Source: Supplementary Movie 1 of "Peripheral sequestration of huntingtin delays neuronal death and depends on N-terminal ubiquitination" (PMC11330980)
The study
The authors express a tagged fragment of mutant human huntingtin, the Huntington's disease protein, in cultured rat cortical neurons and use weeks-long confocal imaging to follow where the protein is and how the cells fare.

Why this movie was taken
It is part of the basic description of neurons expressing the fragment with its N-terminal lysines intact. Cells from newborn rats were infected with lentivirus on day 12 in culture; imaging began 8 days later, under slow perfusion. One vector encodes Htt134Q:EGFP (huntingtin exon 1 with 134 glutamines; green) and mCherry (red, a fill showing cell shape), separated by a self-cleaving T2A peptide; overlap looks yellow. Single panel, one field with one neuron, its cell body and dendrites. Stacks (usually 12 planes, 0.8 µm apart) were taken every 2 h for 22 days. The label gives cycle number (0 to 269) and clock time of day, not elapsed time. No scale bar is visible in the frames seen.

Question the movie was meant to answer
How do the level and distribution of Htt134Q:EGFP in a neuron change, if at all, over about three weeks, compared with mCherry?

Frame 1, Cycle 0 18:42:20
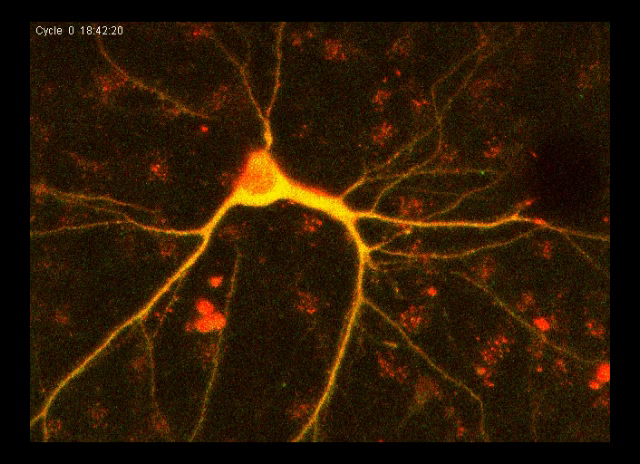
This cultured rat cortical neuron makes mutant huntingtin exon 1 and mCherry from a single transcript, and T2A separates them during translation. Because synthesis is coupled, a later change in Htt134Q:EGFP relative to mCherry would point to altered clearance, movement or aggregation of the fragment rather than to altered transcription. In other work, soluble exon 1 diffuses through the cytoplasm, is degraded by proteasomes and autophagy, and can nucleate abruptly into an inclusion that drains the soluble pool. The film asks whether any of this happens here over three weeks.

Eight days after infection, the neuron looks healthy, with a plump soma and smooth, unbeaded, branching dendrites. Htt134Q:EGFP is still diffuse, filling the perinuclear cytoplasm and following mCherry into thin branches, with no obvious inclusion in the soma or main dendrites. The nucleus contains relatively less Htt134Q:EGFP than mCherry, which fits the known nuclear export activity of huntingtin's N-terminal 17 residues, though the brightest cytoplasm may be saturated, so its level is hard to judge.

The granular clusters around the neuron are strong in the mCherry channel but nearly lack EGFP. They are probably lysosomal mCherry or autofluorescent material in neighbouring cells or debris, not huntingtin aggregates.

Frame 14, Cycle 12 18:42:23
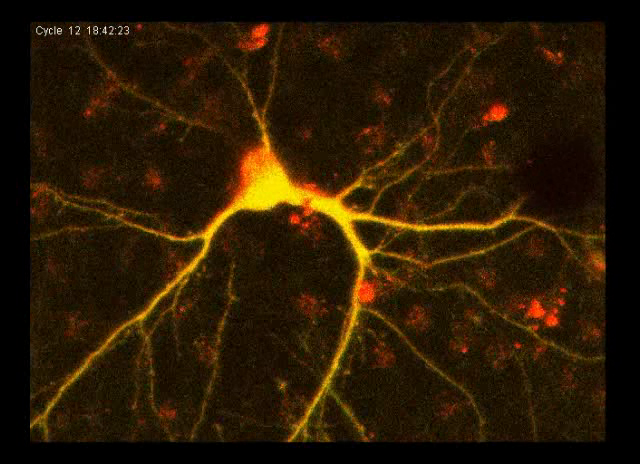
The neuron is accumulating Htt134Q:EGFP faster than it removes it, and the fragment is still soluble. Through about cycle 7 its signal barely changes; then, by cycle 12, it rises in soma and dendrites alike, while mCherry in the dendrites gains less, and no discrete bright inclusion drains either compartment. Because T2A couples synthesis, a growing EGFP-to-mCherry ratio suggests slower net clearance of the fragment, or a pool still approaching steady state. However, the images become smoother over the same few cycles, so a change in acquisition could account for part of the rise, and its size is uncertain. Fragment-rich cytoplasm now fills the soma's base and obscures the once-round nuclear outline, leaving an mCherry-weighted region at one side that is probably the nucleus.

The arbor keeps its main branches, without beading or retraction, so the rising load is not yet visibly toxic.

My earlier reading of the granular clusters needs refining: the brightest ones relocate between cycles, briefly touching the soma and dendrites, so they are probably motile microglia carrying ingested mCherry or autofluorescent material, while fainter clusters stay put, probably lysosomes in resident cells.

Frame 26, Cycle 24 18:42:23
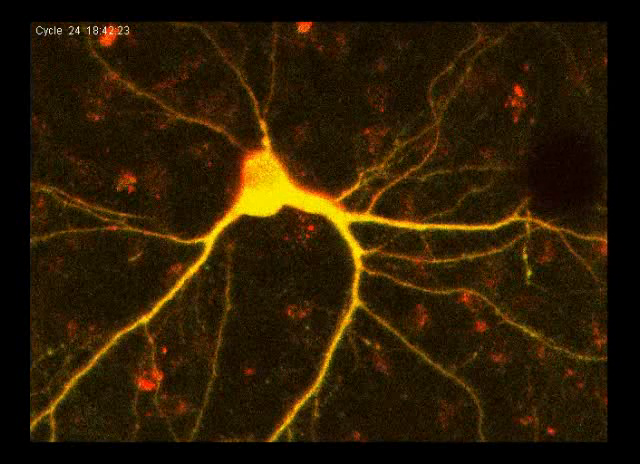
The neuron's soluble fragment pool is levelling off. The EGFP share in the thick dendrites creeps up to a high point around cycles 16-20 and then holds, while soma and main dendrites carry only slightly more of both products of the transcript than a day earlier. Thin branches already shift back a little toward mCherry. Synthesis and removal of the fragment may therefore be approaching balance, which weakens my earlier suggestion of slowing Htt134Q:EGFP clearance, although saturation hides the true ratio in the brightest cytoplasm.

The mCherry-weighted region of the soma, probably the nucleus, keeps about the same EGFP signal and stays dimmer than the base, so there is no sign yet of the fragment collecting there. No discrete inclusion forms.

The main arbor persists without beading. By the end, a thin, varicose, EGFP-rich process lies beside a distal dendritic branch point, possibly an exploring axon from this or another infected cell. The brightest mCherry-channel clusters keep roaming, one passing the soma and then along the upper dendrite without visible damage, consistent with microglial surveillance.

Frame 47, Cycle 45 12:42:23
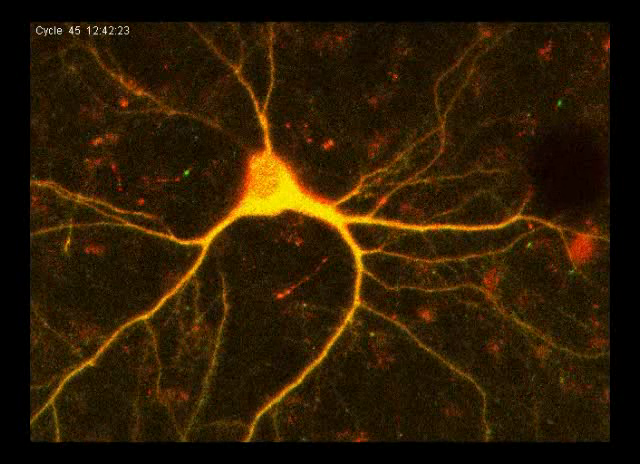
The neuron's dendrites are now losing fragment relative to mCherry, and the first compact Htt134Q:EGFP puncta appear around them. The EGFP share falls steadily from about cycle 24 onward in thick dendrites and thin branches, by roughly a sixth by cycle 45. Since T2A couples synthesis, the fragment is probably turning over faster than mCherry, which may still be accumulating. EGFP bleaching would look similar, so this alone does not show that the amount of fragment has fallen.

No inclusion forms in the soma or main dendrites. Outside them, spots rich in EGFP but almost without mCherry become visible from about cycle 34, with around three to five per view by the end. They are probably small aggregates, because the fragment is concentrated there without its co-expressed partner. In another neuron of the same study, similar puncta sit in or at the tips of thin processes resembling growing axons, so an axonal location is likely, but I cannot tell whether these axons belong to this neuron.

The bulging base of the soma flattens and the round, mCherry-weighted nucleus re-emerges as its EGFP falls. This favours overlying cytoplasm, rather than nuclear entry, as the reason its outline was hidden earlier.

The arbor stays unbeaded, while the varicose process by the distal branch point disappears.

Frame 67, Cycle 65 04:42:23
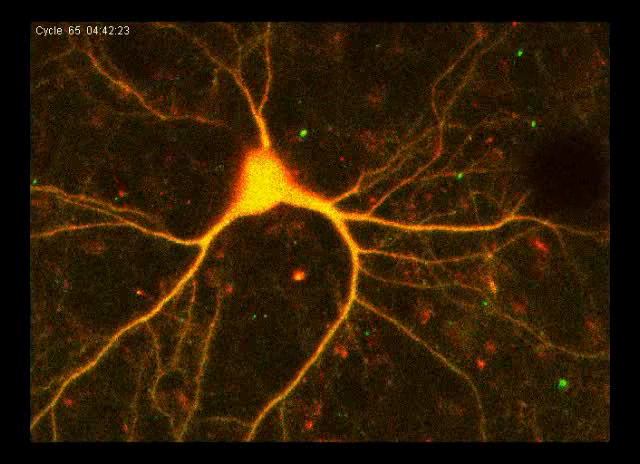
The neuron's probable nucleus is filling with Htt134Q:EGFP while its dendrites keep shifting slowly toward mCherry. The round nuclear outline blurs and then vanishes, mostly between cycles 54 and 62, as its centre gains EGFP to match the cytoplasm. Nuclear entry or cytoplasm overlying a rotated nucleus are both possible, because saturation hides the difference. In the dendrites, preferential loss of soluble fragment and continued mCherry accumulation would look alike. The main arbor stays intact and unbeaded, and no compact inclusion forms in the soma.

Meanwhile the compact EGFP-rich, mCherry-poor puncta off the soma and main dendrites become more numerous, from about five to about nine, and brighter. Most are mobile: few occupy the same place from one 2 h cycle to the next. One is drawn out into a short comet-like streak as it passes the top of the soma, and some lie at the end of a thin process or beside an mCherry-channel cluster. Small aggregates carried in or at the tips of axons fit this best; transport by microglia is a less direct alternative. Some puncta briefly overlap a dendrite and move on, so contact alone does not place one inside this neuron's dendrites, but it also does not rule out this neuron's own axon.

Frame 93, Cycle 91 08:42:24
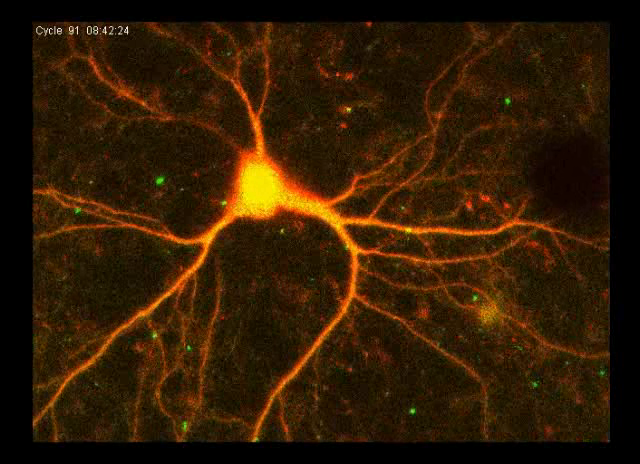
The neuron now holds more Htt134Q:EGFP in its probable nucleus than in the surrounding cytoplasm, the reverse of its starting state. By about cycle 70 the EGFP-rich area has become a smooth, rounded, nucleus-sized zone where the fragment-poor nucleus used to be. Afterwards it stays saturated while the surrounding cytoplasm and the dendrites fade toward mCherry. This favours nuclear entry over the overlying-cytoplasm explanation I left open, although no nuclear marker confirms it.

Its breadth and diffuse filling argue against a compact inclusion. The N17 segment of huntingtin normally promotes export from the nucleus, and polyglutamine expansion is reported to weaken the interaction with the nuclear pore protein TPR that supports this export [PMC11753208]. Slow entry with weak export is therefore plausible, as is faster fragment clearance in the cytoplasm. Falling dendritic EGFP fits either, but does not prove that fragment moved from the dendrites.

Puncta rich in EGFP and poor in mCherry continue to accumulate outside the soma and main dendrites, from about nine to about fifteen, and more of them now keep their place between cycles. Some lie over dendrites, but cannot be assigned to this neuron.

The main arbor stays intact and unbeaded, so neither change is visibly toxic yet. A hazy patch carrying both labels emerges among the distal dendrites, possibly a weakly infected neighbour.

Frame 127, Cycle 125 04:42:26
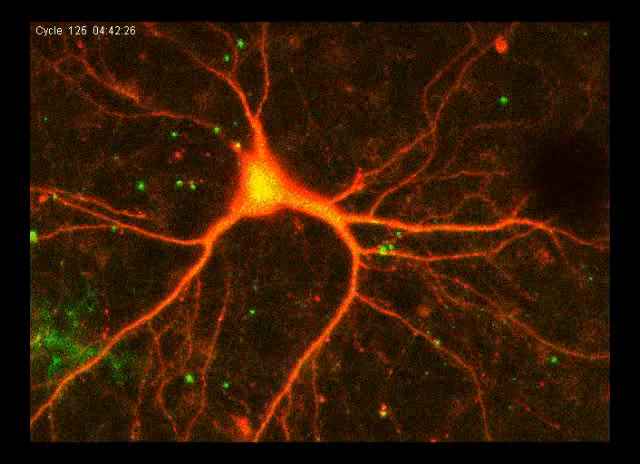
The neuron is losing soluble Htt134Q:EGFP while keeping its mCherry, and punctate EGFP keeps rising around it. Over nearly three days the fragment's share of signal in the dendrites falls steadily by about a third. In the soma the peripheral cytoplasm fades first, and the centre stays saturated until about cycle 120 before it too dims. mCherry signal in the arbor is still increasing, so synthesis of the transcript has probably not stopped, and removal of soluble fragment is the better explanation, by degradation, by aggregation, or both.

The remaining somatic EGFP keeps a smooth, rounded outline centred on the nuclear site. It narrows as it dims but does not take on the shape of the soma, which supports a nuclear pool that outlasts the cytoplasmic one.

Compact EGFP-rich puncta increase from about fifteen to twenty or more, so the fragment becomes increasingly concentrated as the diffuse pool falls. This timing is consistent with aggregates taking up some of it, but their owner cells are unknown. One appears on a dendritic side branch between cycles 97 and 98, close to its final brightness from the start, and stays; arrival from elsewhere and rapid local nucleation would look the same.

The main arbor remains intact and unbeaded. The earlier hazy patch vanishes by about cycle 102. At the end an EGFP-rich, mCherry-poor patch appears beside a distal dendrite, possibly a glial cell or released material.

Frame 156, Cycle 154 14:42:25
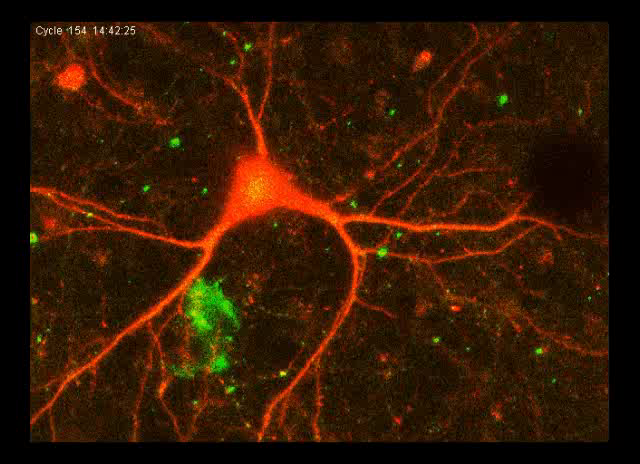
The neuron continues to lose soluble Htt134Q:EGFP, and the loss is uneven. EGFP in the soma declines moderately to about cycle 138, drops sharply by cycle 140, fluctuates, then falls again until only a faint, rounded signal at the nuclear site remains. The dendrites shift toward mCherry more gradually. mCherry stays bright, as do EGFP-rich puncta outside the neuron, so removal of soluble fragment outpacing resupply is more likely than a detection loss; a small depth shift could sharpen the step, and reduced synthesis, masked by long-lived mCherry, remains possible.

No inclusion forms in the soma or main dendrites. Puncta around the neuron stay numerous, about thirty per view, so aggregation elsewhere, including in axons that could be its own, is a possible sink for the fragment alongside degradation.

The main dendrites stay unbeaded, but my "intact arbor" now needs qualifying: one thin side branch shortens to a stub after about cycle 143, suggesting local retraction, although dimming or a focus shift could hide its tip.

The EGFP-rich patch is probably a motile cell, correcting my released-material option. It roams, extends thin processes, crosses a dendrite and ends compact and ruffled beside it, which fits microglia. Its scant mCherry is unexpected for T2A expression, so it may carry ingested fragment or be autofluorescent.

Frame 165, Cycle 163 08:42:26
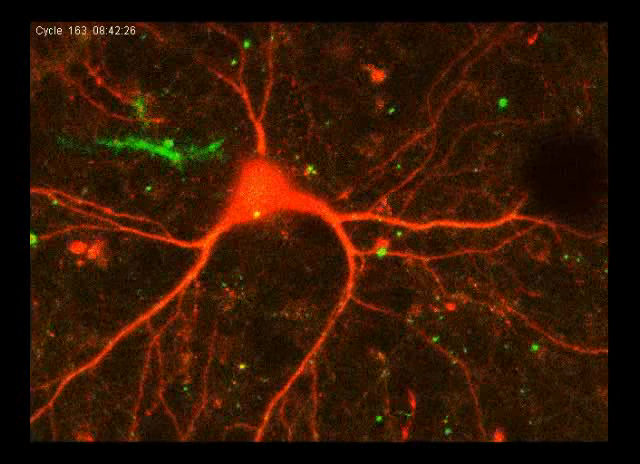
The neuron keeps losing soluble Htt134Q:EGFP, its faint somatic signal nearly gone by the end while mCherry stays bright. A brief EGFP rise at the soma around cycles 159-160 is not recovery: the motile EGFP-rich cell climbs along the dendrite, overlaps the soma as a ring, then leaves, and the signal leaves with it. I see no clear transfer of fragment or damage to the neuron.

That cell branches, spreads and finally stretches into a rod within 18 hours, which suits a microglia-like glial cell. Its signal fills thin processes rather than sitting in discrete vesicles, weakening my idea of ingested fragment; its identity remains unproven.

A compact spot at the soma base recurs in almost the same place. It could be an early inclusion, but a spot outside the cell or debris looks the same, and it must persist to count.

The side branch I thought had retracted is visible along a long path again, so dimming or focus probably explained its loss.

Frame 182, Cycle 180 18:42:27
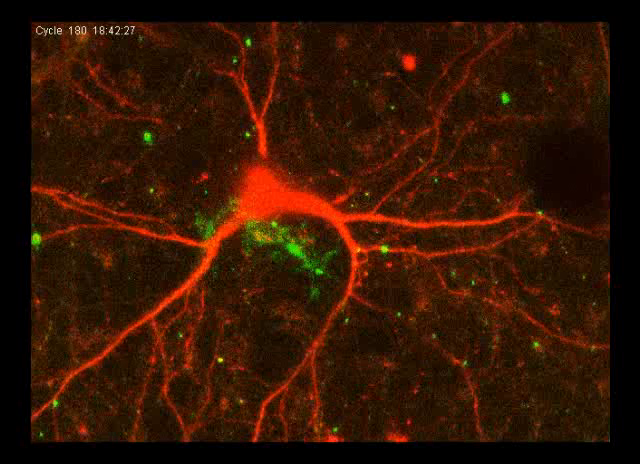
The neuron stays nearly depleted of soluble Htt134Q:EGFP, and the EGFP now at its soma belongs to the motile cell, probably microglia-like, which has returned and lingers. Over about 34 hours this cell spreads over the soma base, ramifies along the neighbouring dendrite, compacts at its branch point, hugs the soma's flank, then stretches beneath the soma. In other work, microglia repeatedly contact neuronal cell bodies as surveillance; that may be happening here, but I see no engulfment or lasting EGFP gain in the neuron. The soma's base slims slightly, which could be shrinkage or rotation; the main dendrites stay unbeaded.

The soma-base spot holds its place through cycle 174, but at the end the nearest similar spot lies just outside the soma. This weakens the inclusion reading, though they may be different spots.

When the motile cell leaves its earlier site, a compact EGFP-rich spot remains near where a bright nodule overlapped it. The cell either deposited it or passed a separate object without removing it.

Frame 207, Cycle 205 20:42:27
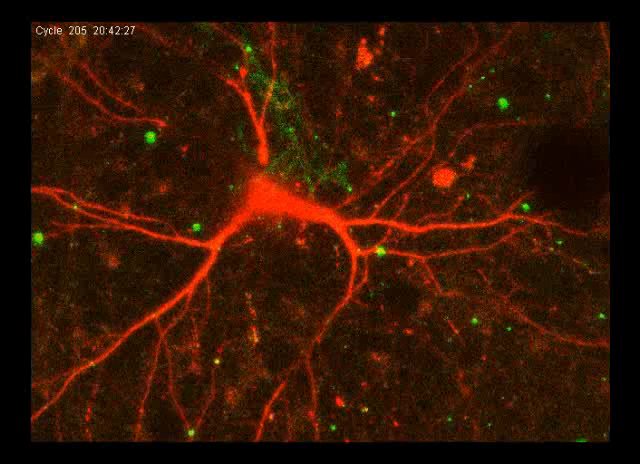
The neuron remains essentially depleted of Htt134Q:EGFP over these 50 hours, with no recovery and no somatic inclusion, while mCherry persists. Its soma narrows, mostly after cycle 197, and the middle lower dendrite thins and dims. Volume loss is possible, but the hazy junction with the apical dendrite suggests that part of the cell may lie outside the imaged depth. The main dendrites are not beaded, so degeneration is not established.

The motile, probably microglia-like cell crosses the soma around cycle 188, with signal on both flanks. It ramifies beyond it, travels out among distal dendrites by 197, then returns and spreads as a dim lacework along the apical dendrite. This repeated contact leaves no lasting EGFP in the neuron, favouring surveillance over transfer.

A compact EGFP-rich spot holds its place on a dendritic side branch throughout. It is a better inclusion candidate than the soma-base spot, though a bouton or glial fragment pressed against the dendrite would look similar.

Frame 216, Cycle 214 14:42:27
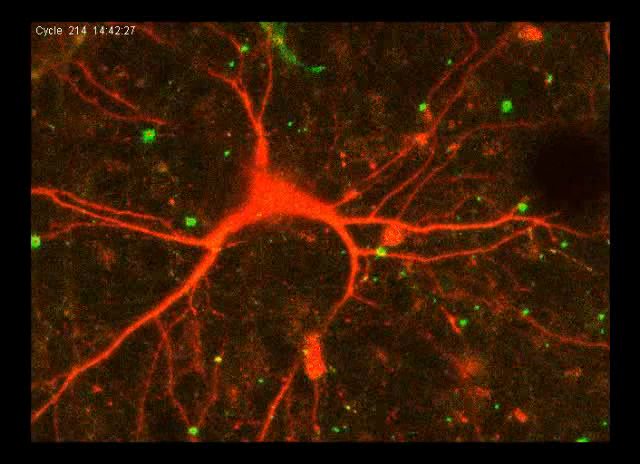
The neuron holds steady over these 18 hours: it stays essentially depleted of soluble Htt134Q:EGFP, keeps its mCherry, and forms no somatic inclusion. The junction between soma and apical dendrite, still hazy through cycle 211, becomes continuous by the end and the soma looks fuller, so the narrowing I noted earlier was probably largely incomplete depth coverage rather than volume loss.

The surrounding glia do most of the moving. The EGFP-rich cell leaves the soma and repeatedly remodels its lacework around the apical branches, with most of it beyond the field by cycle 214. Granular mCherry-channel cells, probably microglia, travel far within one 2 h cycle; one covers the proximal dendrite at cycle 208 and is gone by 209, leaving the dendrite intact, which fits surveillance without engulfment.

The compact EGFP-rich spot on the side branch persists, even with a granular cell beside it at cycles 213-214. However, several spots outside the neuron are just as stationary, so persistence alone supports an inclusion less than I implied.

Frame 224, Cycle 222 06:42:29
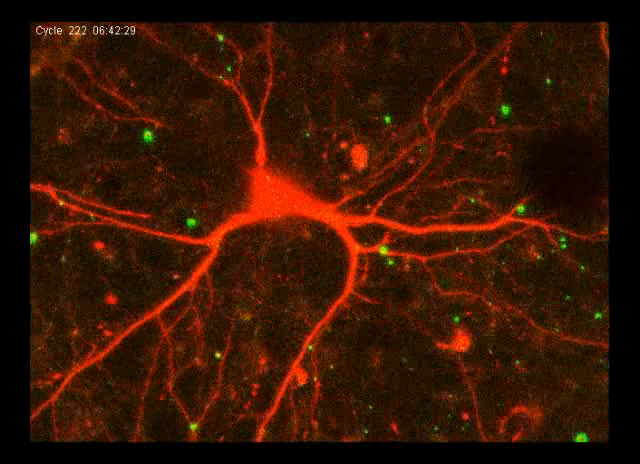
The neuron stays essentially depleted of soluble Htt134Q:EGFP for another 16 hours, with mCherry retained and no somatic inclusion. Its middle lower dendrite, faint below its side branches at cycle 214, becomes thick and continuous by about cycle 218, while the junction between soma and apical dendrite narrows again. Opposite changes in two parts of one cell fit a shift in imaged depth better than regrowth or atrophy, so the dendritic thinning I flagged at cycle 205 was probably not volume loss.

Granular cells, probably microglia, keep patrolling: one covers the proximal lower dendrite at cycle 215 and is gone by 217, leaving it intact. Another ends as a rounded body with a tail near an EGFP-rich punctum, which it has not visibly removed. The EGFP-rich motile cell has left the field.

The puncta outside the soma and main dendrites hold at a little over twenty. Whether they lie inside axons or free in the culture cannot be seen. The side-branch spot persists, and a smaller companion, clear from cycle 218, sits just off the dendrite. That makes aggregates in passing axons or boutons at least as plausible as a dendritic inclusion.

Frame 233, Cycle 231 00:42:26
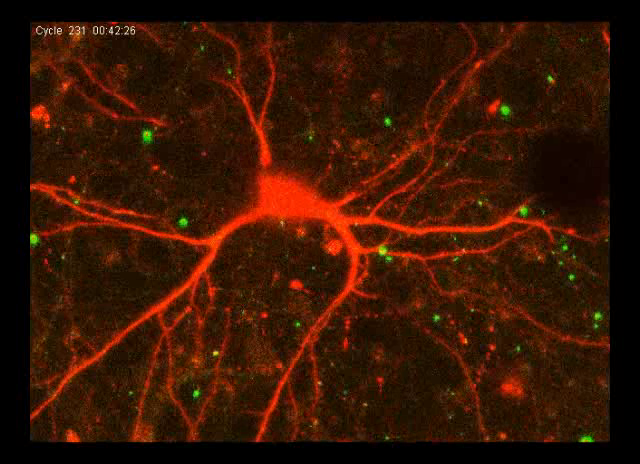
The neuron stays essentially depleted of soluble Htt134Q:EGFP, keeps its mCherry and unbeaded main dendrites, and forms no lasting somatic inclusion over these 18 hours.

A granular cell, probably microglia, appears to patrol across it: one lies near the soma through cycle 225, beside the apical dendrite at 227, on that dendrite's branch point at 228, then over the soma at 229. By 231 a similar cell sits against the proximal lower dendrite. If this is one cell, it follows the neuron's surface within hours. Its speckled patch on the soma leaves no residue, so it was not an inclusion.

The EGFP-rich puncta have become mostly stationary: roughly two thirds now occupy the same place from one cycle to the next, whereas few did when they first became numerous. Aggregates that have grown too large to move, or have lodged in boutons or other cells, would behave this way. One keeps a granular neighbour from cycle 227 onward yet remains. A minority still move; one over the lower dendrite is absent from it by 229, with a similar spot just beside it, and another leaves a thin-branch junction by 225, which suits transport along an axon. The side-branch spot and its companion persist, still ambiguous.

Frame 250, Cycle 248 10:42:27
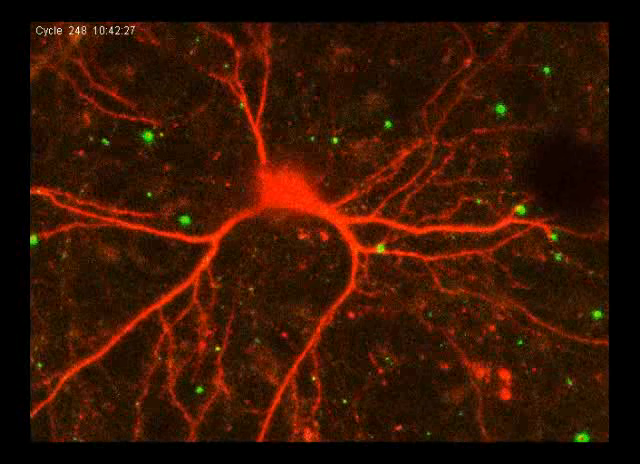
The neuron holds steady for another 34 hours: Htt134Q:EGFP shows no recovery or somatic inclusion, while mCherry and unbeaded main dendrites persist. Long-lasting depletion without visible degeneration is consistent with fragment removal keeping pace with any remaining synthesis, or with little synthesis.

The surroundings keep turning over. An EGFP-rich motile cell, probably the earlier one, enters by cycle 239, spreads across distal branches at 242 and is gone by 248. It covers an EGFP-rich spot, which survives, but the spot's mCherry-channel neighbour is missing afterward. That neighbour may have been engulfed, displaced or simply have migrated. Granular cells, probably microglia, still patrol; one touches a proximal dendrite at 237 and leaves it intact. Rounded mCherry-channel bodies gather near a thin distal dendrite by 248, possibly several cells or fragments of one.

The side-branch spot persists, but its companion shifts against the dendrite by 239 and is gone by 242. The companion was therefore probably mobile or cleared, and the two spots need not share an identity.

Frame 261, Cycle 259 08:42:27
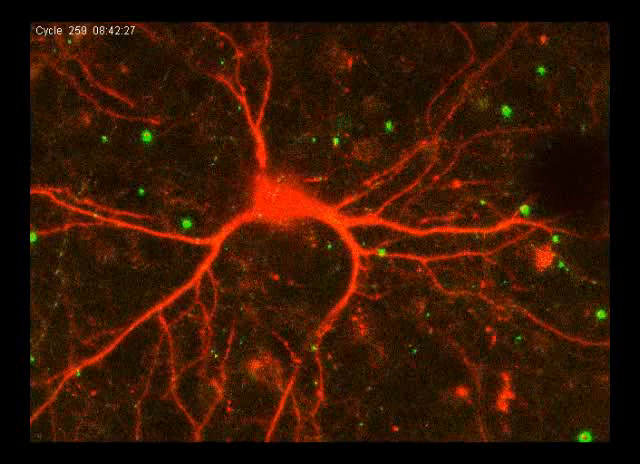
The neuron remains essentially depleted of soluble Htt134Q:EGFP after another 22 hours, keeping its mCherry and forming no lasting somatic inclusion. A stretch of its middle lower dendrite turns patchy after about cycle 250 and is interrupted by 259. A granular cell lies against this stretch around cycles 253-255, so local injury or engulfment is possible. However, the segment beyond the gap stays smooth, and this dendrite has faded and returned before. The apical junction also fades around cycles 255-257, then refills, so depth coverage is the likelier cause.

Another granular cell visits dendrites near the soma and farther out without visible damage. The rounded bodies near the thin distal dendrite become a bright body that elongates and compacts, favouring a motile phagocyte over static fragments.

One long-stationary EGFP-rich punctum near the lower branches dims abruptly between cycles 254 and 255, lingers faintly to 257 and is then gone. A large granular body reaches its neighbourhood only around cycles 256-257, after the dimming began, so engulfment by that body is not a good explanation for the first loss. Splitting, movement out of the imaged depth, or breakdown within its own process are alternatives. The other puncta remain, and the side-branch spot persists.

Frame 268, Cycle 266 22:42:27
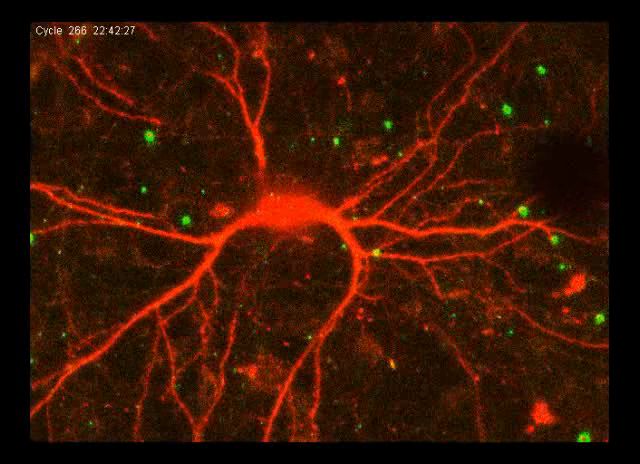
The neuron ends this 14-hour interval still depleted of soluble Htt134Q:EGFP, with mCherry retained and no somatic inclusion. Its interrupted middle lower dendrite becomes continuous from about cycle 261 and stays so, making the local injury or engulfment I considered at cycle 259 unlikely. The apical junction meanwhile fades and the soma looks flatter, again favouring a small shift in the imaged depth or the cell's tilt over growth and shrinkage.

A granular cell, probably microglia, lies over an EGFP-rich spot near the distal dendrites at cycle 260, moves along to another by 263, and leaves both in place. Contact therefore often fails to remove such spots, perhaps because they are not recognised or are too firmly embedded. Another granular cell reshapes from a hooked to a compact, lobed body, fitting a motile phagocyte. The side-branch spot persists, still ambiguous. A small dual-label spot appears at cycle 265 and has moved by 266, possibly a carried vesicle or fragment.

